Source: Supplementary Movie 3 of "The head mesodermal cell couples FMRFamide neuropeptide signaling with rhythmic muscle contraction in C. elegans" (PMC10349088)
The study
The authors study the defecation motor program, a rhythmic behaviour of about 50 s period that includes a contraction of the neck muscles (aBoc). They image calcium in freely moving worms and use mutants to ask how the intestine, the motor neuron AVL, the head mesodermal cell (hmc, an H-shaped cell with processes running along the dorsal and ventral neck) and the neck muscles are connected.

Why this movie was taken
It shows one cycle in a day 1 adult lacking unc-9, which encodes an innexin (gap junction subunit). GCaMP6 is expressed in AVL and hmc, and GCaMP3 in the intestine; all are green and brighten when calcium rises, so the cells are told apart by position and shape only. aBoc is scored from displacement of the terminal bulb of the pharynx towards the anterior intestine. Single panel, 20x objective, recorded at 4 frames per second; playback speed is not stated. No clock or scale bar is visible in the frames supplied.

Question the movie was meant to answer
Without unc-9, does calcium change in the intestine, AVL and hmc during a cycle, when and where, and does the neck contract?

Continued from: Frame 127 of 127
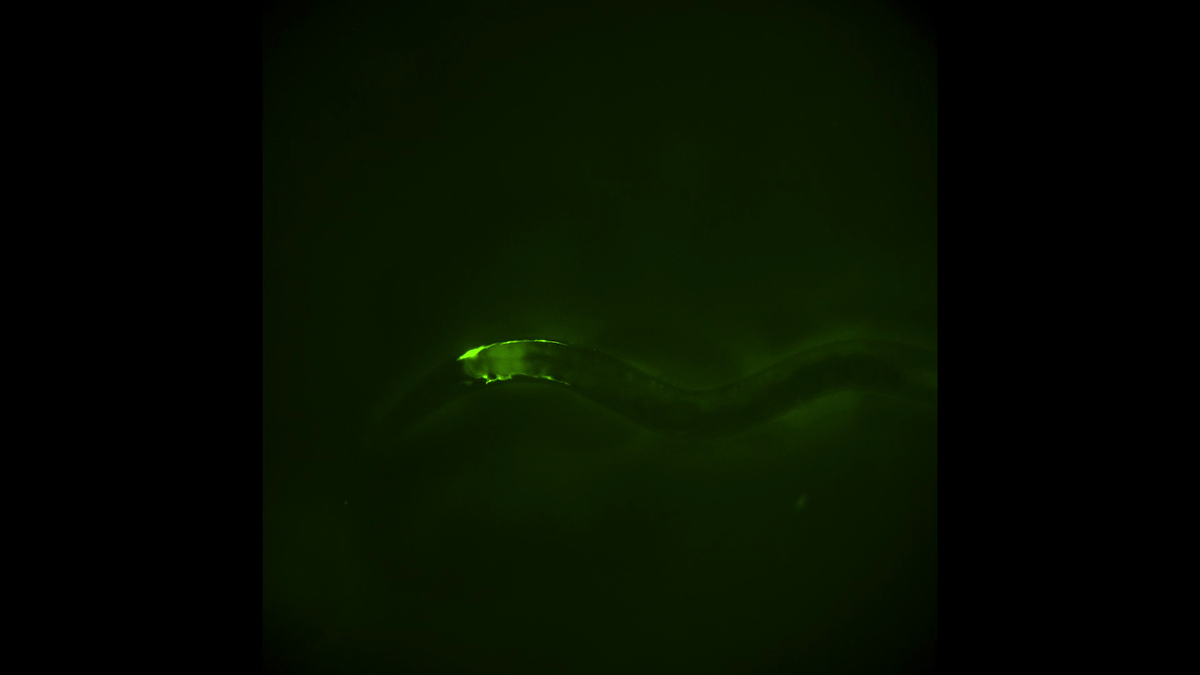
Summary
The defecation motor program turns a gut rhythm into muscle action. From other work, intestinal calcium triggers NLP-40 release, which excites AVL (PMC9120479); hmc can then relay excitation to the neck muscles. The file opens with a title card up to frame 18 and then holds each recorded image for two or three frames. It therefore shows 49 images, or about 12 s at 4 images per second, counted here from frame 19. GCaMP3 in the gut was rising clearly by frame 40 (about 2 s), both in the rear of the anterior pair and in the most tailward gut in view; midbody gut followed by frames 42–46, and the anterior pair saturated at frame 51 (3.5 s). The authors' AVL and hmc spike captions appear at frame 67, but hmc first brightens visibly at frame 71 (5.75 s) and lights both long lines by frame 76. It stays bright to the end. The anterior gut leaves saturation at about frames 71–76 and is back at its starting level by about frame 91 (8 s). The worm backed along its own track until about frame 67 and then crawled forward; I saw no aBoc.

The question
The movie answers this partly. Calcium rises without UNC-9 in the intestine (frames 35–51) and in hmc (frame 71 onward). A round ventral spot slightly ahead of hmc, probably the AVL cell body, triples its contrast between frames 71 and 76. This supports the AVL caption, but its identity is inferred from position and its order relative to hmc is not resolved. The neck shows no visible aBoc: hmc keeps its distance from the gut while it fires, and the ventral spot draws only gradually closer as the neck bends and the worm moves headward. In the authors' wild-type movie the same landmarks jerk tailward just after the hmc spike and the ventral spot closes on the gut by about a fifth. The bulb itself is not resolved, so the caption remains the main evidence. This places the likely block after hmc activation. One animal and one cycle, without muscle calcium, cannot show which junction needs UNC-9; it also helps couple body-wall muscle cells to each other (PMC3793928).

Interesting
First, hmc stays bright from frame 71 to 127, at least 6 s, although the gut recovers within about 2 s of the hmc rise. This is not special to the mutant: hmc also stays bright for more than 5 s, to the end, in the wild-type movie. A long hmc calcium signal or slow sensor decay could explain it. The persistence is clear; the cause is a guess. A faster sensor would help.

Second, visible hmc brightening follows anterior gut saturation by about 2 s and the clear gut rise by about 3.5 s, close to the authors' stated delay of about 3 s. Peptide release or an all-or-none threshold in AVL could set it. I am fairly sure of the lag. Separate-colour sensors with altered NLP-40 release would test it.

Third, the worm reverses while gut calcium climbs and turns to forward crawling about when hmc fires. In wild type, backward movement peaks between the posterior and anterior contractions and forward movement follows expulsion (PMC4657007). This pattern may thus survive without UNC-9 and without aBoc, but one cycle could be coincidence; many tracked unc-9 cycles would tell.

